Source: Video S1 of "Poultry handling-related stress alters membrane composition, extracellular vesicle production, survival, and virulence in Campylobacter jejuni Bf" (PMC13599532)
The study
The authors take the aerotolerant clinical strain C. jejuni Bf, expose it to steps imitating poultry slaughter (5 min at 50°C, 4 min at −20°C, then oxygen exposure at 4°C), and compare stressed with unstressed cells in shape, behaviour, membrane, proteins and released vesicles.

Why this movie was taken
It is the unstressed reference, to be compared with a second movie of cells 4 h after the combined stress. Live Bf cells are in liquid after cultivation under microaerophilic (low-oxygen) conditions; for the study, cultures were grown in BHI broth at 37°C. No fluorescent marker is mentioned. The paper describes phase-contrast microscopy with a 100× oil objective, but does not state the settings for this movie; the purple-to-yellow colours seem to be a display scale for brightness, not a stain. Single panel, 80 frames, 512 × 512 pixels. Frame interval and scale are not given, and no clock or scale bar is visible. The paper does not say what the individual spots and rings, or the large rings near the top, are.

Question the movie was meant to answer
What do C. jejuni Bf cells look like, and how do they behave in liquid, before any stress?

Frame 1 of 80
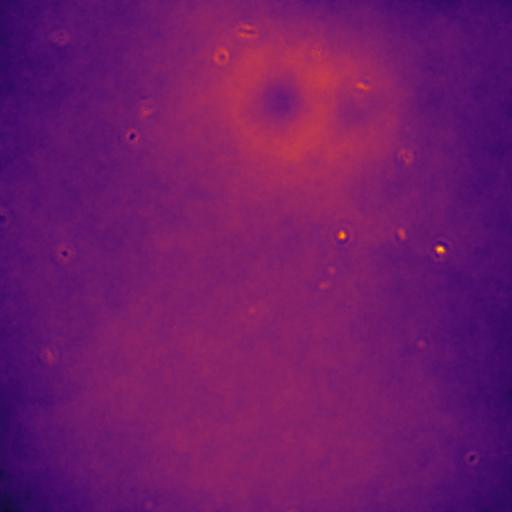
Campylobacter jejuni is a slender, spiral, Gram-negative bacterium, usually with a flagellum at each pole. In other work, its motors draw on the proton gradient that respiration maintains across the inner membrane. They rotate both flagella: the trailing one pushes while the leading one wraps around the helical body, and switching their roles reverses the cell. This suits life in intestinal mucus. Swimming therefore depends on an intact envelope, active respiration and working motors, all of which heat, freezing and oxygen could damage. This movie sets the unstressed baseline for shape and behaviour after low-oxygen growth.

Here the population is sparse, with roughly fifteen to twenty small, separate objects, probably mostly single Bf cells, and no obvious large clumps. A few look elongated, as expected of rods or spirals, while others are compact spots or dark-centred rings. The rings need not be coccoid cells: a short helix lying at another depth, or seen end-on, can look round in unlabelled optics. No helical turns are resolved, and flagella are too thin to see. The broad rings near the top are far larger than the other objects and probably are not cells in focus. One frame cannot distinguish swimming cells from drifting or attached ones; the following frames must test that.

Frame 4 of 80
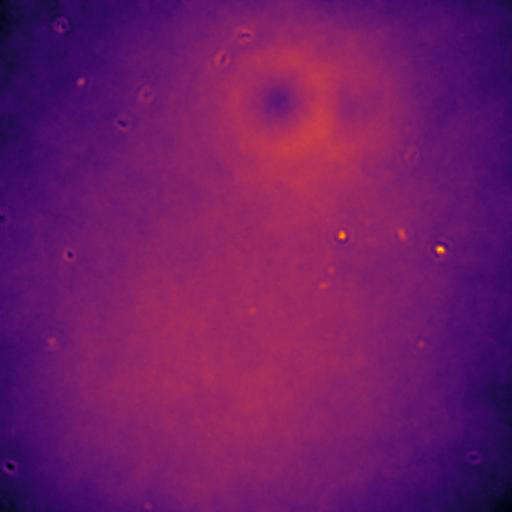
The population now separates into free and immobile objects. About nine move independently and are the best candidates for suspended Bf cells. Several toward the left edge shift by one or two body lengths in roughly the same direction, while others barely move, so Brownian motion and weak flow could account for these displacements without flagella.

The bodies also turn and change depth: one compact, dark-centred ring becomes a tilted, elongated body, and another ring narrows and lengthens before shortening again. This supports reading such rings as short rods or helices seen partly end-on, rather than as coccoid cells.

The best hint of swimming is an object near the large rings that is gone one frame later, followed by new spots far to its left in successive frames. One fast cell could link them, but so could several cells crossing focus.

About nine others, including the two brightest, hold their exact positions. My earlier "mostly single Bf cells" was too generous: these may be cells stuck to glass, or debris or marks in the optics.

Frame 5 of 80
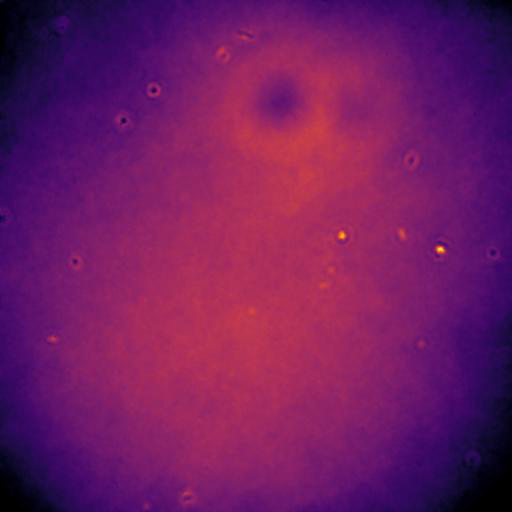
Most suspended Bf candidates are still making small, individual moves, and these now look mainly like Brownian jostling. Two dark-centred bodies toward the left both shift rightward by up to about a body length, but one rises as the other sinks, while a cell right of the large rings moves down and one just left of them moves up. Random motion therefore dominates this step. Most of the other tracked bodies rise slightly, however, and one step is too short to exclude the weak shared drift I suggested earlier. Without the frame interval, slow swimming cannot be excluded either.

Rotation and depth changes continue: the cell above the large rings narrows to a thin streak, one near the left edge lengthens, and a faint upper-left ring becomes a sharp, dark-centred one. This again suits short rods or helices better than fixed spheres.

The small bright body at upper left vanishes, and new bodies appear near the right and bottom edges. Fast swimming or focus crossing could explain these. The dark body lost at lower left may simply be hidden as that corner darkens. The fixed objects remain still.

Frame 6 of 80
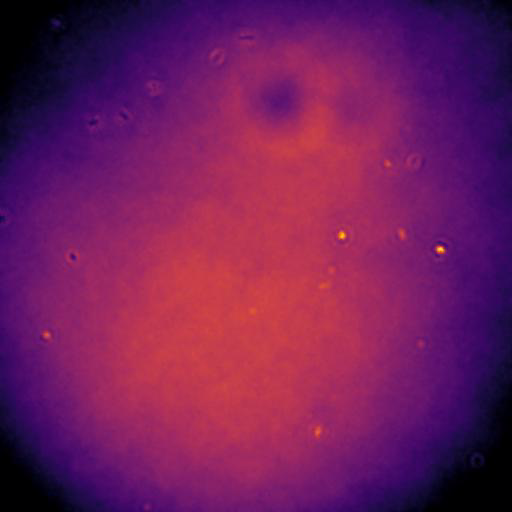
The unstressed sample now looks like two suspended behaviours: bodies that jostle in place, and others that come and go within one frame. The tracked bodies move less than about half a body length, leftward or upward on the left side but slightly rightward on the right, which again fits Brownian motion better than shared flow.

The two bodies that appeared near the right and bottom edges last frame are already gone. Three others appear: one beside a dark-centred body at upper left, one left of the ring at right, and one low in the field, where no blurred precursor was visible. Slow diffusion through focus explains such abrupt turnover poorly, so it modestly strengthens the case for fast, flagella-driven swimmers. No continuous track links arrivals to departures, though.

Tumbling continues: a dark-centred upper-left body becomes a tilted rod, and a short streak at lower left becomes a compact spot, as a short rod or helix turning through focus would.

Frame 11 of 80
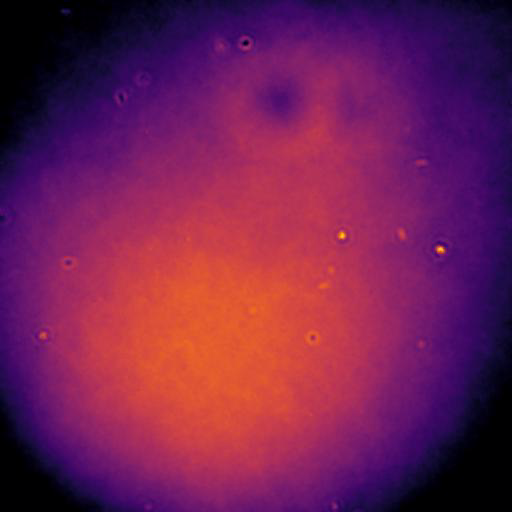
The unstressed population keeps its two behaviours, and the jostling group now fits Brownian motion more firmly. The dark-centred body at left wanders left and then partly back, and the bright one below it also shifts back and forth; neither makes the steady run expected of a propelled cell. Two neighbours left of the large rings stay close for the whole interval without visibly sticking together.

These bodies keep rotating or tilting. The streak above the large rings becomes a dark-centred spot by frame 10, while the ring at right becomes a spot and then a streak. Such changes within a few frames suit a short rod or helix turning end-on, not conversion to coccoid form.

Visitors still come and go: two bodies at the right edge show only in frame 8, and a ring appears near the centre in frame 11. Some are probably fast swimmers, but no run can be tracked. My "within one frame" was too strict: the spot beside the right-hand ring lasts into frame 7, shifted about one body length, and a bottom-edge body persists from frame 9. The immobile objects stay put.

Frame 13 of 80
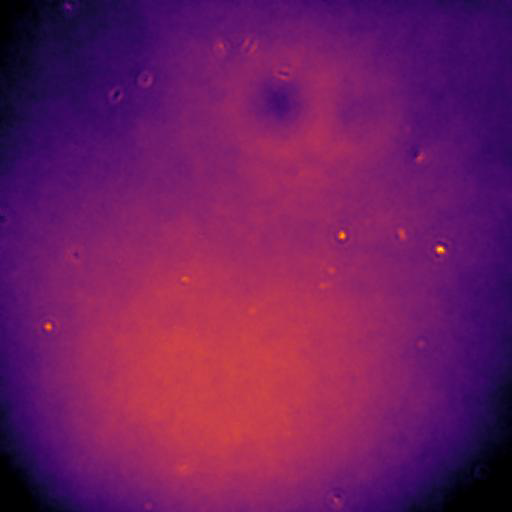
The contrast between the two behaviours sharpens, and active swimming by part of the population becomes the likelier explanation. The central ring disappears by frame 12, when four new bodies appear: two right of the large rings, one beside an immobile object and one low in the field. By frame 13 those positions are empty and four others are occupied. The low bodies in the two frames could be one cell that moved left by several body lengths, but two cells remain possible.

The jostlers provide an internal comparison: over the same intervals they move by only about a body length or less. Diffusion alone would not readily take similar-sized cells so much farther, so flagella probably drive the visitors. The jostlers may be cells with idle motors or no working flagella.

The two left-hand jostlers both move up and right, so weak local drift deserves more weight than my frame 11 note gave it. The dark-centred cell left of the large rings becomes parallel streaks, again suggesting tilting of an elongated body.

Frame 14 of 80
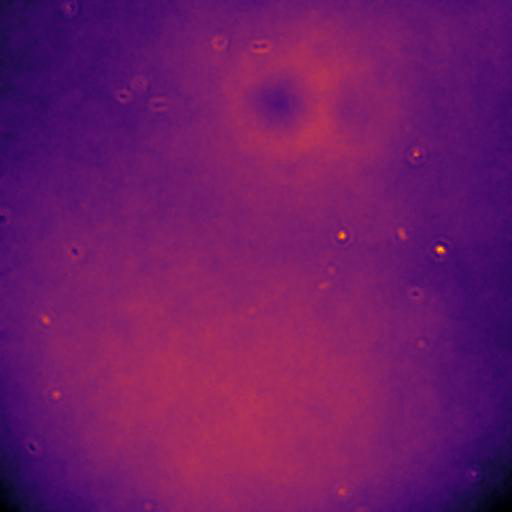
The unstressed population now offers its first plausible swimming path. An elongated body lies between the upper-left pair and the large rings, where nothing was visible one frame earlier. It falls nearly in line with the body right of the large rings in frame 12 and the one at their upper margin in frame 13, each step covering about eight to nine body lengths leftward. In frames 13 and 14 the body lies lengthwise along this path, as a flagella-driven rod or helix would. One swimmer is therefore likely, although different cells remain possible.

The jostlers move far less. The two neighbouring dark-centred bodies at upper left approach each other by less than a body length, and the two left-hand jostlers rise slightly. One frame is too short to test weak shared drift. Both cells above and left of the large rings persist, and the right-hand one turns from parallel streaks into a side-on, elongated body.

The isolated visitor left of centre and the low one are both gone. The first loss is probably real despite the dimmer field, because a fainter immobile object nearby stays visible. New bodies also appear at lower left and below the right-hand immobile pair, without secure matches.

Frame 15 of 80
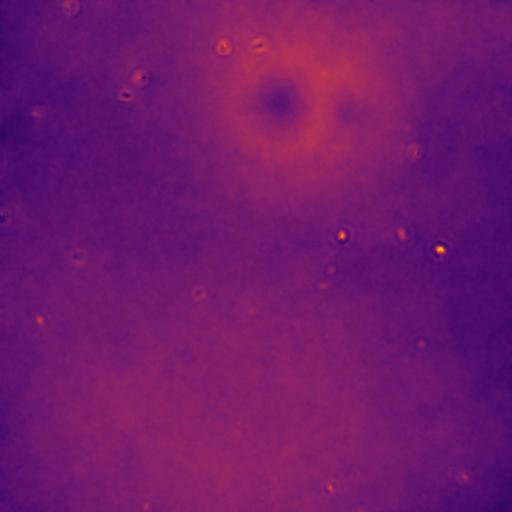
The likely swimmer continues its run. The elongated upper-left body is gone, and a bright, compact one lies about nine body lengths further left, near the left edge. It extends the line from frames 12 to 14 with nearly the same step, so one cell probably crossed most of the field in three frame intervals at a steady pace, as flagellar propulsion would drive it. The path is joined from single positions, so identity remains unproven.

The jostlers again move locally, with no directional shift evident over this one step. The two left-hand jostlers now step apart, one right and downward, the other left, and the dark-centred upper-left pair separates slightly after converging. Such independent reversals suit Brownian motion and argue against adhesion within the pair. Two cells low in the field shift left by about half a body length, too little to demonstrate swimming.

The cell below the right-hand immobile pair and two at lower left also vanish, while a ring appears left of centre. Faint immobile objects remain visible, so dimming does not explain these losses.

Beside the large rings, the side-on body becomes a ring with an oblique slit, and the right-hand jostler turns from spot to slanted streak, probably by tilting.

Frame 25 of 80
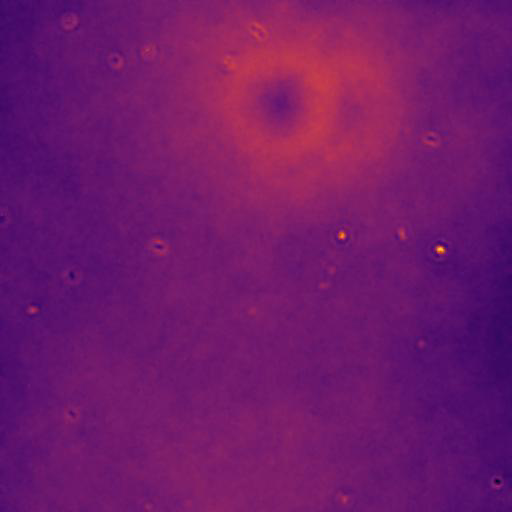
The suspended Bf cells have now wandered far enough for random movement to stand out, although weak shared drift beneath it cannot be excluded. The two left-hand jostlers approach each other, one sinking as the other rises, while the two cells by the large rings part, one upward and the other downward. Opposed moves between neighbours suit Brownian motion, whose displacement accumulates over time. The dark-centred upper-left pair climbs about two body lengths while separating, further weakening any idea of adhesion.

One candidate for directed movement is the cell near the lower right corner. After frame 17 it progresses rightward in every view, by about two body lengths. Slow swimming is possible, but two other right-side cells also end further right, so weak local drift is too.

Visitors still turn over: the ring left of centre is gone by frame 17, and two dark-centred bodies occupy new places in frame 25. This fits fast swimmers but gives no traceable run. The right-hand cell turns from streak to dark-centred spot to side-on body, again indicating reorientation, not coccoid conversion.

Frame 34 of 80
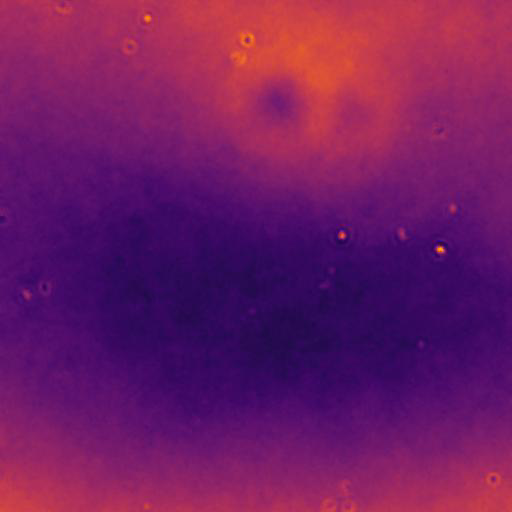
The unstressed cells keep jostling, and the exception I raised at frame 25 now fits random motion better: the cell near the lower right corner turns back left and upward until about frame 31, then returns most of the way. The two left-hand jostlers close to about one body length apart, one shifting left and down while the other rises, and the two cells beside the large rings draw together after parting. They end close enough that contact is possible, but nothing shows attachment. The three upper-left cells all rise by roughly one to two body lengths, and most other tracked cells also end higher, so weak upward drift beneath the random steps is likely over this interval.

Visitors still turn over. A spot above the right-hand immobile pair shifts about two to three body lengths between frames 33 and 34, a possible short swimming step if it is one cell.

The upper cell beside the large rings rounds from a slit into a sharp ring, again probably by tilting. The dark central band is probably uneven illumination and could hide faint cells.

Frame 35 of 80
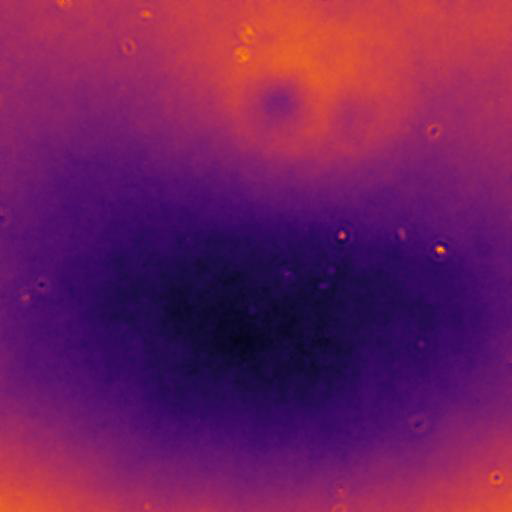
The unstressed Bf cells keep jostling while visitors turn over, so active swimming by a few cells remains likely but untracked. The spot above the right-hand immobile pair, which I offered as a possible short swimming step, is now gone. Two other bodies appear, one left of the faint immobile pair near the centre and a dark-centred one at lower right. The central arrival is probably real, since it shows despite the deeper dimming there. Of the two rings at the bottom edge, only one remains, at a position between them, so its identity is unclear.

The two cells beside the large rings and two of the three upper-left cells rise by up to about half a body length, keeping weak local drift possible there. The left-hand jostlers instead move apart vertically.

Reorientation continues: the sharp ring by the large rings becomes an uneven, elongated body, and the bright upper-left spot becomes oblong, as tilting short rods or helices would.

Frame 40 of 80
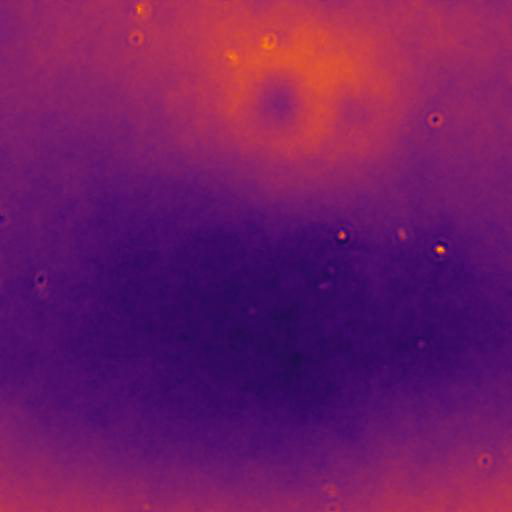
The unstressed suspended cells keep diffusing independently. The two cells beside the large rings, which had come close enough to touch, now part to between two and three body lengths, one moving right and the other slightly left, so they were not stably attached. The left-hand jostlers do the reverse and nearly overlap by frame 40, though contact at the same depth is unproven. Many other suspended cells rise by up to a body length or two, so weak upward drift remains possible. The cell at the top edge leaves the field.

Visitors still turn over quickly. Single bodies appear near the centre in frames 36, 37 and 38, several body lengths apart. One swimmer changing direction could explain them, but so could three cells crossing focus. None remains there in frame 40, although the central dimming has eased.

Both left-hand jostlers become slanted streaks in frame 36, then shorten again, as tilting rods or helices would.

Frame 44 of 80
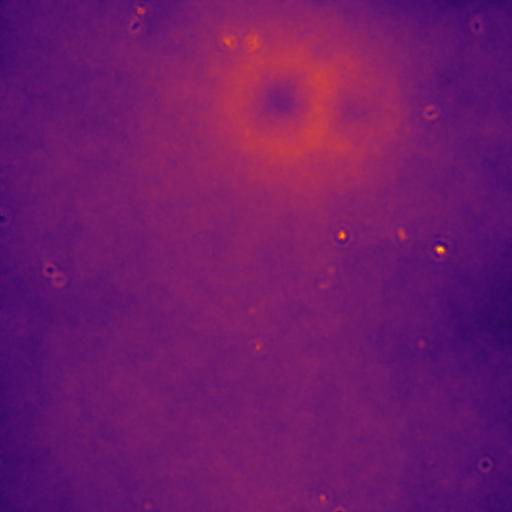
The unstressed cells still divide into slow jostlers and quick visitors. The frame 41 visitors at lower right and the right edge are replaced in frame 42 by one beside an immobile body and one lower down. One appears at lower left in frame 43, and two others, near the centre and at upper right, in frame 44. None stays put. The upright streak at lower right could be the body seen higher up in frame 42, several body lengths along its axis, as in a propelled run, but two cells remain possible.

The left-hand jostlers separate from near-overlap, then travel up and right together, about a body length apart. Local drift or loose contact could explain this. Bottom-edge cells move downward, but by no more than random steps would give over four frames, so they do not rule out the weak upward drift raised at frame 40. The cells by the large rings converge again, consistent with Brownian motion.

The right-hand cell turns from dark-centred spot to streak to slit-centred ring, again probably tilting.

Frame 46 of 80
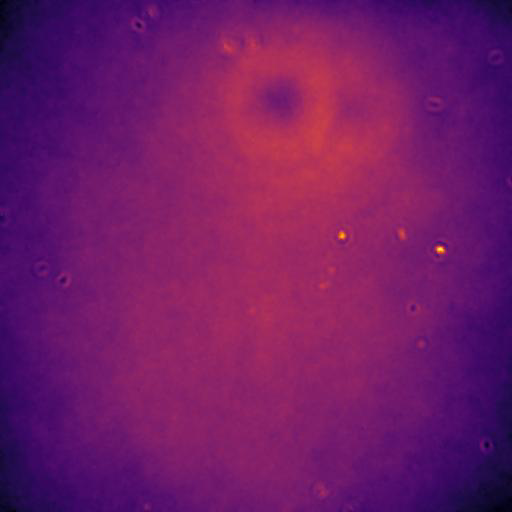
The unstressed Bf cells keep jostling independently, and the left-hand jostlers now look less like a loosely attached pair. They travelled together up to frame 44 but step apart in both following frames, one left and one right, to well over a body length. Proximity followed by Brownian separation is enough to explain this.

On the right, two long-tracked cells rise, the one near the lower right corner by over a body length, while one cell beside the large rings sinks slightly. Weak local drift is possible on the right, but not a field-wide flow.

Both frame 44 visitors are gone by frame 45, when one appears below the large rings for that frame only. The faint ring at upper right in frame 46 might be a returning cell. Another arrival, above an immobile object, stays for both frames, shifts less than a body length and becomes dark-centred, so not every visitor needs to be a fast swimmer.

The right-hand cell becomes side-on again, probably by tilting.

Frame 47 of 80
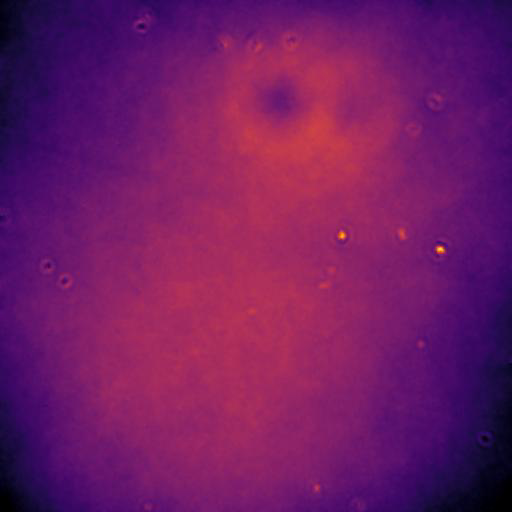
The unstressed Bf cells again show slow jostling beside rapid turnover. The two left-hand jostlers both step right by less than half a body length, one rising and the other sinking slightly. The cells by the large rings part a little, while the upper-left pair closes to near-overlap, perhaps only in projection. This mixture still fits Brownian motion better than shared flow.

The dark-centred visitor above an immobile object, which barely moved over two frames, is now gone although that fainter object remains visible. It may have started swimming or simply left focus; slow movement at one moment therefore does not rule out a motile cell. The faint upper-right ring has also gone, and new rings appear left of and below the right-hand cell and above the large rings. One swimmer covering several body lengths could link two of these positions, but no match is secure.

The right-hand cell changes from side-on to rounded, and a bottom-edge ring becomes a compact spot, again probably by tilting or changing depth.

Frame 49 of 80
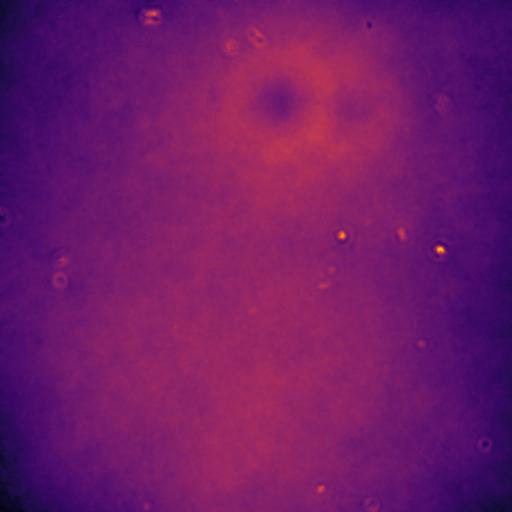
The unstressed Bf cells keep jostling, with no clear shared flow over these two frames. Several drift rightward, including the upper-left body, the right-hand cell and two bottom-edge cells. However, the lower left-hand jostler shifts left as its neighbour steps about a body length right, leaving them nearly stacked, and the cell near the lower right corner sinks after its recent rise. Independent Brownian motion dominates, although so short an interval could not reveal a slow drift beneath it.

Visitors turn over again: the rings above the large rings and beside the right-hand cell are gone by frame 49, and an upright streak between the upper-left body and the large rings shows only in frame 48. A spot at upper right could be one cell moving a body length or more up and left by frame 49, too little to prove swimming.

The near-overlapping upper-left pair now looks like one side-on body with two parallel bright bands. This could be one tilted cell after its neighbour left focus, or two cells overlapping; it is not evidence of division or adhesion. The right-hand cell becomes dark-centred, then faint, probably as it changes depth.

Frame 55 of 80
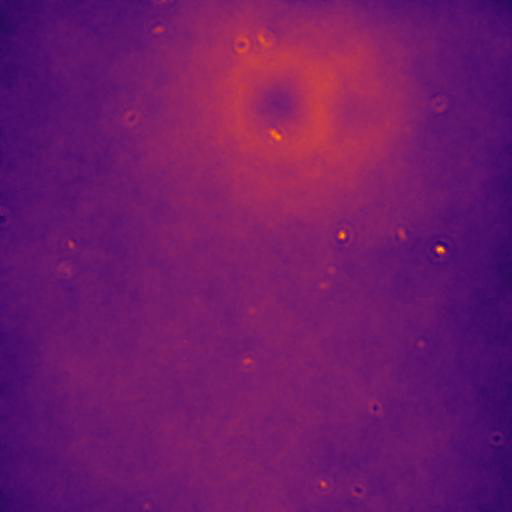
The unstressed sample now gives its strongest hint of directed swimming. Two bright, elongated bodies appear left of the large rings in frame 54. By frame 55 neither position is occupied, and one similar body lies further down and right, over the larger ring. Its long axis points back roughly toward both earlier positions, so one cell probably travelled about four to eight body lengths along its axis, as flagellar propulsion would drive it. Which of the two it was, and whether it is the same cell, remain uncertain.

The jostlers move far less, but several rise together: the upper-left bodies, both left-hand cells, the bottom-edge cells and the one near the lower right corner. Weak upward drift on top of Brownian motion therefore deserves more weight than I gave it at frame 49, although the cells beside the large rings mainly shift right.

The two-banded upper-left body is followed by two adjacent bodies at the top edge, favouring overlapping cells. A lower-right visitor lingers from frame 53 to 55, moving only about a body length, so it need not be swimming.

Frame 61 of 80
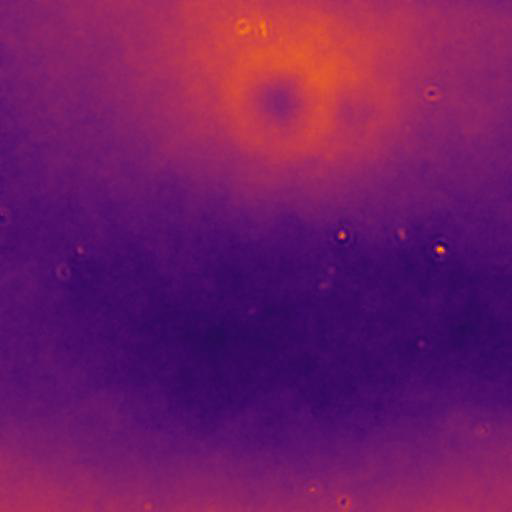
The unstressed Bf cells now give the clearest evidence so far of a swimmer that turns. The elongated body over the larger ring is followed by a similar one about four body lengths right in frame 56, one slightly back left in frame 57, then one about five lengths down and right in frame 58; none remains there in frame 59. Their matching shape and brightness favour one swimmer, probably reversing briefly and turning. A low central body may also swim: it descends about three body lengths, then returns upward over two frames. Identity remains unproven in both cases, but these paths far exceed the jostlers' steps. In other work, switching which polar flagellum is wrapped reverses the cell (PMC7332011); no flagella are resolved here.

Visitors are unusually numerous up to frame 58, with four or five in each frame, then fall to none by frame 61.

The upward drift I favoured at frame 55 is neither confirmed nor excluded: cells beside the large rings rise, while bottom-edge cells sink and one left-hand jostler descends slightly. The right-hand member of the pair above the large rings turns from horizontal to upright across frames 59–61, supporting tumbling of an elongated cell. The upper-left cells disappear, at least one after reaching the top edge.

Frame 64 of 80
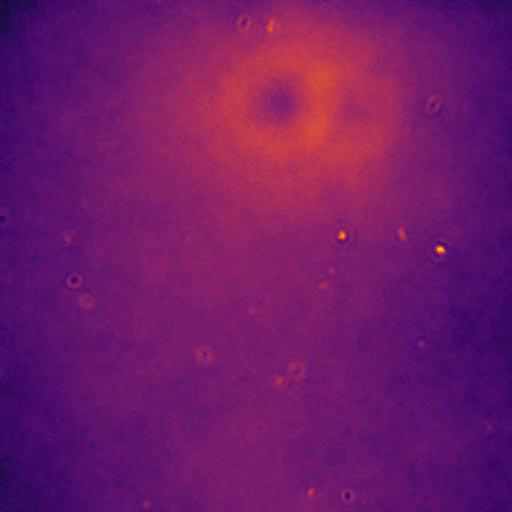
Visiting cells return after the lull at frame 61, probably because several motile cells crossed the focal layer by chance. Three appear in frame 62 (two at upper left, one at lower left), four others in frame 63 and about five in frame 64, nearly all in new places. This matches the numbers seen in frames 53–58, so the supply fluctuates rather than showing an exceptional burst. The easing central dimming does not explain the return, because faint immobile objects there stay visible throughout. One swimmer could link the lower-left bodies of frames 62 and 63, eight to nine body lengths apart. Another could link a spot at the left edge in frame 63 with a ring just below the left-hand jostlers in frame 64, about five body lengths away. Neither path is secure. Two visitors lie side by side low in frame 64, which is no evidence of division or attachment.

The jostlers again provide the contrast: the two on the left part, one rising and the other sinking, by up to about a body length, and the right-hand cell sinks similarly. That cell changes from ring to upright slit to oblique slit, and the right-hand body above the large rings turns from upright to diagonal and mostly back, supporting rotational diffusion of short rods or helices.

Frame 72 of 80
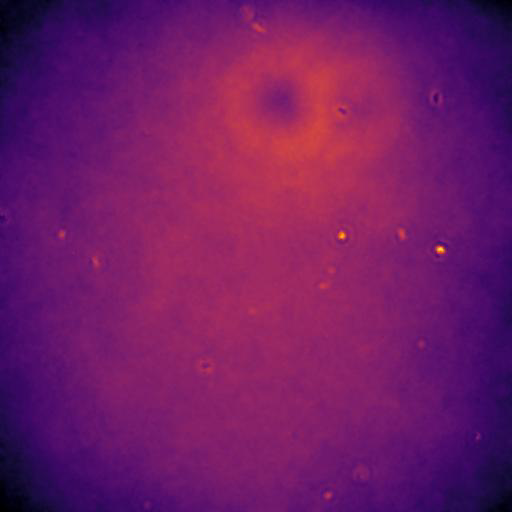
One visitor now traces the clearest run among this interval's visitors. The ring just below the left-hand jostlers in frame 64 is followed by single bodies further right and down in frames 65, 66 and 67. Each step covers about four to five body lengths along a path that curves downward, and in frames 65 and 66 the dark slit lies roughly along the direction of travel. One swimming cell is the likeliest explanation, though identity between frames is inferred.

Other visitors come and go as expected if motile Bf cells reach the focal layer independently, and frame 69 shows none, although faint immobile objects stay visible through the dimming. A ring lies beside the upper faint immobile object in frames 65 and 67 but about two body lengths lower in frame 66. One cell moving down and back, or two cells, could explain this; neither suggests attachment. A dark-centred, oblique body over the large rings in frame 71 lies two to three body lengths further down and right in frame 72, roughly along its long axis, again possibly swimming.

The lower left-hand jostler needs the whole interval to wander about two body lengths up and right, while its neighbour hardly moves. One bottom-edge cell rises and blurs as the other shifts right. The right-hand cell turns from oblique to sideways to upright, again probably by rotation.

